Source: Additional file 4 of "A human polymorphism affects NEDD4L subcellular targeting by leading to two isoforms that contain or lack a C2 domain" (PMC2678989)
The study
The authors tag forms of the ubiquitin ligase NEDD4L that contain or lack a C2 domain (a class of calcium-dependent, lipid-binding targeting domains), image them in live Xenopus laevis kidney epithelial (A6) cells, and test how they and subunits of their substrate, the sodium channel ENaC, behave when intracellular calcium is raised.

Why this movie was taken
It examines the C2-containing form together with the β subunit of ENaC. The A6 line stably expresses β-ENaC tagged with EGFP (green) and was transiently transfected with wild-type mCherry-NEDD4L-C2(+) (red), so not every cell is red. Nuclei are blue (Hoechst 33342). Cells are in 1.97 mM calcium, with 10 µM ionomycin added just before imaging. Single-plane live confocal time lapse, 60x oil objective, 27°C; one panel with three colours overlaid. The printed clock runs from 0 to 236 s after ionomycin; the caption gives one frame every 2 s, although 100 frames over that clock is about 2.4 s each. No scale bar.

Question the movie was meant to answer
Does the distribution of NEDD4L-C2(+) or of β-ENaC within the cell change after the calcium stimulus, and if so when, where, and how do the two relate?

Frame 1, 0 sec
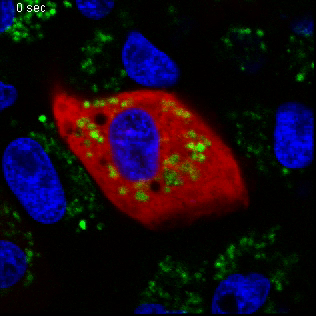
A6 cells are kidney epithelial cells that reabsorb sodium through ENaC, a channel built from α, β and γ subunits. In other work, NEDD4L's WW domains bind PY motifs on ENaC tails, and the ligase ubiquitinates the channel, promoting its removal from the surface and its degradation. This form also has a C2 domain, which could bind membrane phospholipids when calcium rises. Ionomycin carries calcium across membranes, so the experiment asks whether calcium alone can relocate the ligase, its substrate, or both.

At clock 0 the ligase still looks like a resting, soluble protein. In the one clearly transfected cell, mCherry-NEDD4L fills the cytoplasm, is largely excluded from the nucleus and from a few round, vacuole-like compartments, and forms no rim at the cell edge. β-ENaC-EGFP sits mostly in puncta scattered around the nucleus, with no obvious surface outline, so most of the visible subunit is intracellular, probably in endosomes, lysosomes or biosynthetic compartments; no marker here tells these apart. Neighbours without detectable NEDD4L have similar puncta, so this pattern does not require the tagged ligase, and they serve as a built-in comparison. Where the two signals overlap, the puncta may simply be surrounded by cytosolic ligase, which is not evidence of binding.

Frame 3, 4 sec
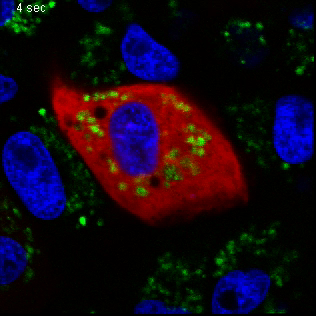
Four seconds after ionomycin, neither protein has visibly relocated. NEDD4L still fills the cytoplasm evenly, stays largely out of the nucleus and the vacuole-like compartments, and forms no rim at the cell edge, so most of the ligase is still behaving as a soluble protein. β-ENaC keeps its perinuclear puncta in the same arrangement, including the row between the nucleus and the nearby cell margin, and the neighbours without detectable ligase look equally unchanged. All the cells move together, which is drift of the sample rather than migration or contraction.

This delay does not yet argue against calcium control. The ionophore must mix into the medium, enter membranes and carry in enough calcium to occupy the C2 domain, so calcium is probably still below the level needed for visible recruitment. No calcium reporter is present to confirm that, and a small membrane-bound fraction could be hidden by the bright cytosolic pool.

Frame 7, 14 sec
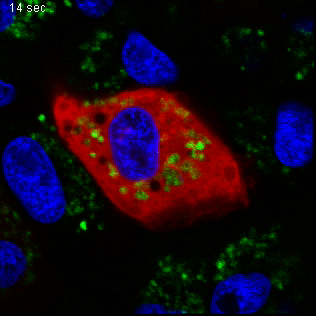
By 14 seconds most NEDD4L is still soluble. It fills the cytoplasm at its starting level, and no continuous rim marks the plasma membrane, so any calcium that has entered has not yet moved a visible share of the ligase. The faint fringe of NEDD4L beyond the cell margin, on the side away from the tapered tip, was already present at 0 seconds and is only slightly brighter, so it is probably a thin ruffle or a different level of the cell that always held some ligase rather than a first sign of recruitment. Round, ligase-poor areas are clearer near the tip and the opposite corner. The tip has faded from the plane, and the nuclear border has sharpened, as a small focal shift would cause.

β-ENaC remains in puncta and gains no surface outline. The row near the margin dims to about half while another punctum beside the nucleus brightens, and puncta in neighbours without detectable ligase dim too, so this fading is not evidence of NEDD4L-driven degradation; focus and bleaching are likelier causes.

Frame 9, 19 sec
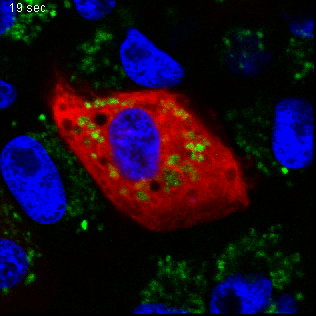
NEDD4L probably begins to leave the soluble pool between 16 and 19 seconds. Most of it is still cytoplasmic and the average level has barely fallen, but thin winding strands brighter than the cytoplasm beside them now run along the flank facing the elongated neighbouring nucleus and toward the broad end, with small ligase-poor spots between them. Such bright lines fit ligase gathering on folded membrane as calcium rises, although no continuous surface rim has formed. The plane has also shifted: the tapered tip returns, the transfected cell's nuclear border blurs, and a deeper or shallower nucleus appears in a neighbour. A new level crossing more vesicles could add dark spots, but would less easily make bright strands out of soluble protein, so recruitment is the better explanation, not yet a certain one.

β-ENaC stays in its puncta, with no surface outline. The row near the margin brightens again in its old positions while puncta on the opposite side of the nucleus dim, so the row's earlier fading was focus rather than bleaching or channel loss.

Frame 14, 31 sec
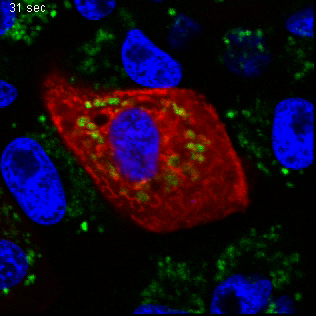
NEDD4L is now leaving the soluble pool for membranes, as expected if calcium has risen enough for its C2 domain to bind phospholipid. Winding strands sharpen along the flank from about 21 to 23 seconds. By 26 seconds the cytoplasm between them has dimmed and brighter ligase marks much of the cell margin. The loss from the cytoplasm is steady rather than a single jump: its signal falls by nearly a third between 19 and 31 seconds. The focal plane is still drifting, but focus alone would not readily turn smooth cytoplasm into fine lines and an edge on a darker background. The strands are probably folded plasma membrane seen obliquely, though internal membranes remain possible, and much cytoplasmic ligase persists.

β-ENaC does not follow. Its puncta largely keep their positions and no surface outline appears. Several bodies around the nucleus dim by about a quarter to a third while the row near the margin does not, as expected while the plane drifts and this cell's nucleus is blurred. NEDD4L does not selectively gather on the puncta, so the ligase's move seems independent of any visible redistribution of this subunit.

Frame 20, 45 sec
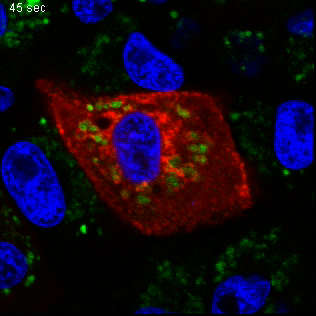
NEDD4L now splits into two visible pools: a patchy, beaded edge at the cell margin and a brighter zone around the nucleus, with dimmer cytoplasm between. The perinuclear zone builds gradually from about 33 seconds, as the peripheral cytoplasm toward the broad end darkens. Ligase may be binding internal membranes there, such as ER or Golgi, if calcium is high throughout the cell; the zone could also be residual soluble ligase in a thicker part of the cell. The focal plane is still moving, since the nucleus sharpens while a faint neighbouring nucleus fades, so the size of this shift is uncertain. The winding strands along the flank disappear over the same period, which suits membrane folds passing out of the plane better than ligase release, because the margin stays marked.

β-ENaC still holds its positions. NEDD4L brightens between and around several puncta beside the nucleus rather than clearly on them, so nearness is not evidence of binding. Neighbours without detectable ligase also keep their puncta, with some dimming.

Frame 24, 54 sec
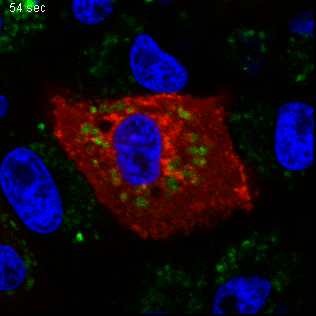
NEDD4L stays in the same two pools, with no sign that it is returning to the smooth, soluble state. The edge pool becomes rougher: beads and short projections of ligase roughen the flank below the tapered tip and the broad end, and a bright patch persists at the far corner. This probably reflects ligase held on small folds or protrusions of plasma membrane. The peripheral cytoplasm also looks grainier and no darker, as it would if the plane were nearing a ligase-coated cell surface. The tapered tip drops out between about 50 and 54 seconds while neighbouring nuclei shift in outline and apparent position, so focal drift, rather than retraction, is the safer explanation. The perinuclear zone persists, but its membrane identity remains unresolved.

β-ENaC keeps its puncta beside the nucleus, with part of the row near the margin dimming and no surface outline. NEDD4L still lies mainly around and between these puncta, so the subunit is not visibly following the ligase to the edge.

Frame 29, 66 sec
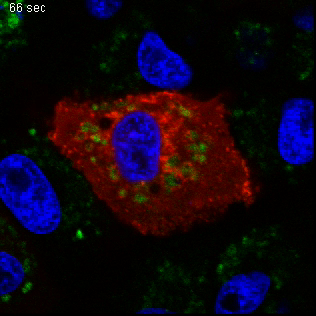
NEDD4L holds a near-steady distribution between 54 and 66 seconds: the fast recruitment of about 21 to 45 seconds is not followed by a comparable new step or by a return to smooth cytoplasm. Ligase remains in beads along the cell margin, including the bright cluster at the far corner, and around the nucleus. Ionomycin probably keeps calcium high enough to hold C2 domains on membrane, with molecules possibly still exchanging within these pools. Small changes in the edge beads and the tip's outline accompany shifting neighbouring nuclei, so focal drift is a better explanation than membrane remodelling.

β-ENaC again keeps its positions, although the row near the margin loses about a third of its brightness. Some puncta in cells without detectable ligase also fade while others brighten, so this is not evidence of degradation. Several larger β-ENaC bodies beside the nucleus look rounded and ligase-poor, with NEDD4L mainly around them, which fits vesicular compartments that the ligase does not fill. Whether it binds their outer membranes cannot be resolved.

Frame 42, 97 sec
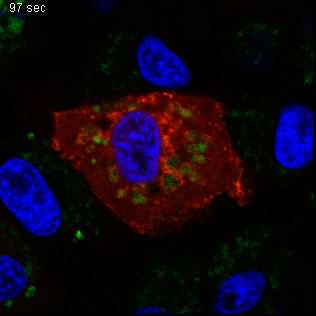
NEDD4L starts to appear inside the nucleus. From about 66 to 97 seconds its nuclear signal rises by about half while the cytoplasm dims by about a tenth, taking the nucleus from about a quarter to about half of the cytoplasmic level. The nuclear border stays sharp, a darker patch inside stays ligase-poor, and nuclei without tagged ligase stay dark, so focal blur or Hoechst spill-over is a poor explanation. Calcium may be loosening the nuclear barrier or changing shuttling, or a protease may be freeing a small tagged fragment; nothing here distinguishes these.

Meanwhile the margin sharpens into a thin, beaded line and the perinuclear pool breaks into spots and short curved segments. In other cells the related Smurf1 C2 domain marks both the plasma membrane and internal anionic-lipid vesicles (PMC7072158), so C2 binding could account for both. Small ligase-edged loops at two corners suggest folds, blebs or vesicles. The margin beside the bright bead cluster draws in and its notch deepens while most nearby nuclei barely shift sideways; contraction is plausible, though focus still changes.

β-ENaC keeps its perinuclear bodies, some still partly encircled by NEDD4L, which does not establish channel binding.

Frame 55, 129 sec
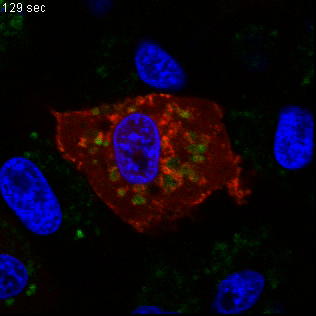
NEDD4L remains on membranes more than two minutes after ionomycin, while its unbound pool keeps spreading into the nucleus. Nuclear signal climbs further as the cytoplasm dims by about 15 percent, so the nucleus reaches about 70 percent of the cytoplasmic level; ligase-poor patches inside it, probably nucleoli, show that this is protein within a focused nucleus. The margin becomes thinner and more continuous near the tapered tip and along part of the broad end, and the perinuclear spots largely keep their places, as expected for ligase on relatively stable internal membranes. Persistent calcium probably maintains this binding, though bleaching could contribute to the dimming.

The margin at the tapered tip moves slightly inward and leaves a thin, ligase-marked strand projecting outward, resembling a retraction fibre. The cell's outline in this plane shrinks by about 6 percent; mild contraction is plausible, but a neighbouring nucleus also shrinks, so focus may still be changing. The loop at the tapered end has flattened into the margin.

β-ENaC puncta hold their positions; one small punctum fades, but neighbours without detectable ligase also dim. A very faint EGFP-channel outline follows the ligase, but similar haze in the cytosol and nucleus, where a membrane channel should not be free, makes spill-over likelier than channel at the surface.

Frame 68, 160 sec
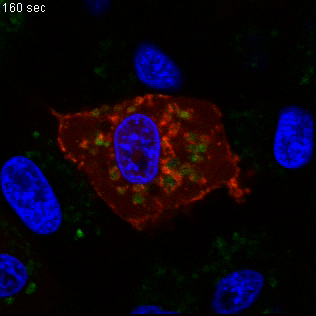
NEDD4L stays on membranes through 160 seconds, with no return to smooth cytoplasm, so the calcium signal has probably not reversed. Its nuclear signal peaks at about 140 seconds and the nucleus now holds about 80 percent of the cytoplasmic level, so the unbound pool is close to balance across the nuclear envelope. The cytoplasm dims slowly and the perinuclear spots and curved segments keep their arrangement, which suggests the accessible binding sites are near equilibrium. The margin becomes a finer line along the broad lower flank, where the hazy fringe outside it fades; ligase-coated folds may be flattening there, or leaving the plane.

The tapered end draws in a little further while its thin strand stays put, supporting mild local retraction. The opposite bead cluster becomes more compact, with rounded, bleb-like pieces. A neighbouring nucleus also shrinks and blurs in the plane, so focal drift still contributes.

β-ENaC remains in the same perinuclear bodies, with modest dimming and no surface outline distinct from the ligase's. NEDD4L partly outlines some larger bodies, so contact with their outer membranes is possible, but the channel is not visibly following the ligase to the edge.

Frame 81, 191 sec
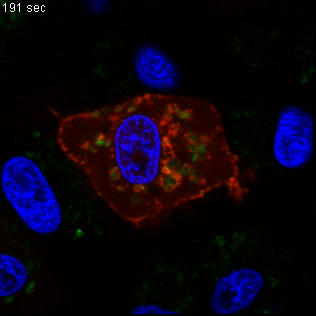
NEDD4L holds its membrane-bound distribution past three minutes, with no return to the cytosol, while the cell edge keeps remodelling slowly. The cytoplasm and nucleus now dim together by about 15 percent, keeping nearly the same ratio, so ligase is no longer accumulating in the nucleus and bleaching probably explains much of the loss. The ligase-marked spots and curved segments around the nucleus stay in place, so recruitment is probably close to its plateau under sustained calcium.

The tapered end gradually loses its sharp corner and becomes a smooth, rounded edge. Its thin strand stays outside, now joined only faintly to the cell, which strengthens the case for local retraction leaving a fibre behind. The lower corner also rounds and draws in, leaving a faint ligase haze beyond it. Calcium-activated actomyosin could drive this, but small focal changes still contribute.

β-ENaC shows no clear move to the edge. The punctum below the nucleus fades by about two thirds, yet puncta in neighbours without detectable ligase dim too, so focus or bleaching remains likelier than degradation. NEDD4L still encircles the large β-ENaC body beside the nucleus, consistent with ligase on its outer membrane, though channel binding is not shown.

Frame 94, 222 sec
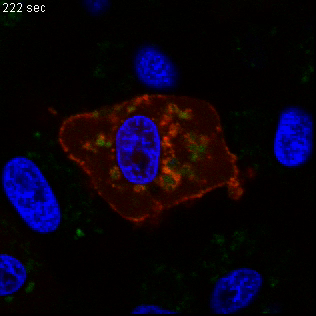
NEDD4L remains on membranes at 222 seconds with no new recruitment step and no return to the cytosol, so binding has probably reached its plateau while calcium stays high. The cytoplasm and nucleus dim slowly in parallel, the nucleus still holding about 70 percent of the cytoplasmic level, and the perinuclear spots and arcs keep their places, though some soften slightly, as bleaching or a small focal change could cause.

The cell edge is still remodelling. The faint link between the tapered end and its strand disappears by about 205 seconds, leaving a shortening, ligase-marked remnant outside, either a severed retraction fibre or one whose base has left the plane. The small point at the lower corner smooths away, and the opposite bead cluster rounds into a bleb-like body, perhaps as the cortex contracts or loosens from the membrane.

β-ENaC still forms no surface outline distinct from the ligase's. The punctum below the nucleus is now almost undetectable, but the larger bodies persist, some partly encircled by NEDD4L. The ligase has therefore redistributed after ionomycin without a clear matching move of this subunit; a small surface pool of channel could go undetected.

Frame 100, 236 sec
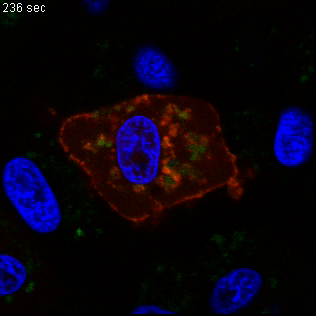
The system has reached a plateau: between 222 and 236 seconds NEDD4L stays in its margin line and perinuclear spots and arcs, without returning to the cytosol, and the unbound remainder stays shared between cytoplasm and nucleus, the nucleus holding about 70 percent of the cytoplasmic level. Edge remodelling has also nearly stopped, as the bleb-like body and the stranded remnant beside the rounded end hold their places. Calcium is probably still high enough to keep C2 domains on phospholipid, with bound and free ligase near balance.

β-ENaC keeps its larger perinuclear bodies. One partly ligase-edged body beside the lower nucleus dims, but its ligase signal fades too, so a small focal change is likelier than channel loss.

Over the movie, the ligase moved to membranes mainly between about 19 and 45 seconds, then entered the nucleus between about 60 and 140 seconds, while β-ENaC showed no clear matching move. Its puncta faded strongly overall, but even more in cells without detectable ligase. A very faint EGFP-channel rim lies where the ligase is and is probably spill-over; binding, ubiquitination and changes in a faint surface channel pool remain untested here.

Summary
NEDD4L ubiquitinates ENaC in other work, and its C2 domain offers a calcium-dependent route to membrane lipid. At 0 sec the ligase filled the cytoplasm of the one clearly transfected cell and was largely excluded from its nucleus, while β-ENaC sat in perinuclear puncta. Fine strands at 16 to 19 sec were probably the first recruitment. Between about 19 and 45 sec cytoplasmic ligase fell by almost half as it marked the cell margin and a perinuclear zone. By 66 sec the edge was beaded; by 160 sec a thin margin line and discrete perinuclear spots and arcs stood out, and these held to 236 sec, probably because ionomycin kept calcium high. From about 60 to 140 sec the ligase signal also rose inside the nucleus, from about a quarter to about 80 percent of the cytoplasmic level. From about 50 sec the cell's outline drew in by about a fifth, partly obscured by focal drift. β-ENaC kept its perinuclear arrangement; its puncta lost about two thirds of their brightness, but those in cells without detectable ligase lost more, so bleaching or focus is likelier than ligase-driven degradation.

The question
NEDD4L-C2(+) changes distribution; β-ENaC shows no clear matching move. Comparing 0 and 19 sec with 66, 160 and 236 sec shows the ligase passing from cytosol to the cell margin and perinuclear structures, mainly at 19 to 45 sec, with nuclear entry later. A very faint EGFP-channel rim appears from about 45 to 97 sec, but it lies where the ligase is and the same haze fills cytosol and nucleus, so spill-over is likelier than channel at the surface. The two proteins meet mainly where ligase partly encircles some β-ENaC bodies, from about 45 sec on, which does not show binding.

The movie answers clearly for the ligase in this cell, but only partly for β-ENaC, because dimming, drift and spill-over could hide a small surface pool. It cannot by itself prove that calcium or C2 is required: it has no untreated or C2-lacking comparison. In the study's companion movies, C2(+) ligase in an α-ENaC cell and the C943A mutant in a β-ENaC cell also leave the cytosol for the edge and spots. C943A probably removes the catalytic cysteine (numbered Cys942 in PMC8298602), so ligase activity is probably not needed for the move.

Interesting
1. NEDD4L marks selected perinuclear membranes, including the rim of a large β-ENaC body (66, 160, 236 sec). In other cells the C2 domain of the related ligase Smurf1 marks plasma membrane and phosphatidylserine-containing vesicles (PMC7072158), so C2 may recognise anionic lipid here, or ligase-coated membrane may have been internalised. The location is fairly certain, the identity unknown. Co-image ER, Golgi, endosome, lysosome and phosphatidylserine markers, with a surface dye to test uptake.

2. Ligase signal enters the nucleus at about 60 to 140 sec and then stays in proportion to the cytoplasm, avoiding nucleolus-like patches. The rise is fairly certain; the cause is unknown. Calcium may loosen the nuclear barrier or alter shuttling, or a protease such as calpain may release a small mCherry fragment. Blot for fragments, test calpain and export inhibitors, and compare mCherry alone.

3. The cell's edge rounds, leaving a ligase-marked remnant beyond the former tip and a bleb-like body at another corner. Calcium-driven actomyosin contraction is plausible; I am moderately sure of the retraction, given drift. The nucleus also looks slightly smaller with sharper Hoechst clumps, but most neighbouring nuclei shrink in the plane as well, two of them more, so focus could explain that. Repeat with z-stacks, a membrane marker, a histone reporter and blebbistatin.

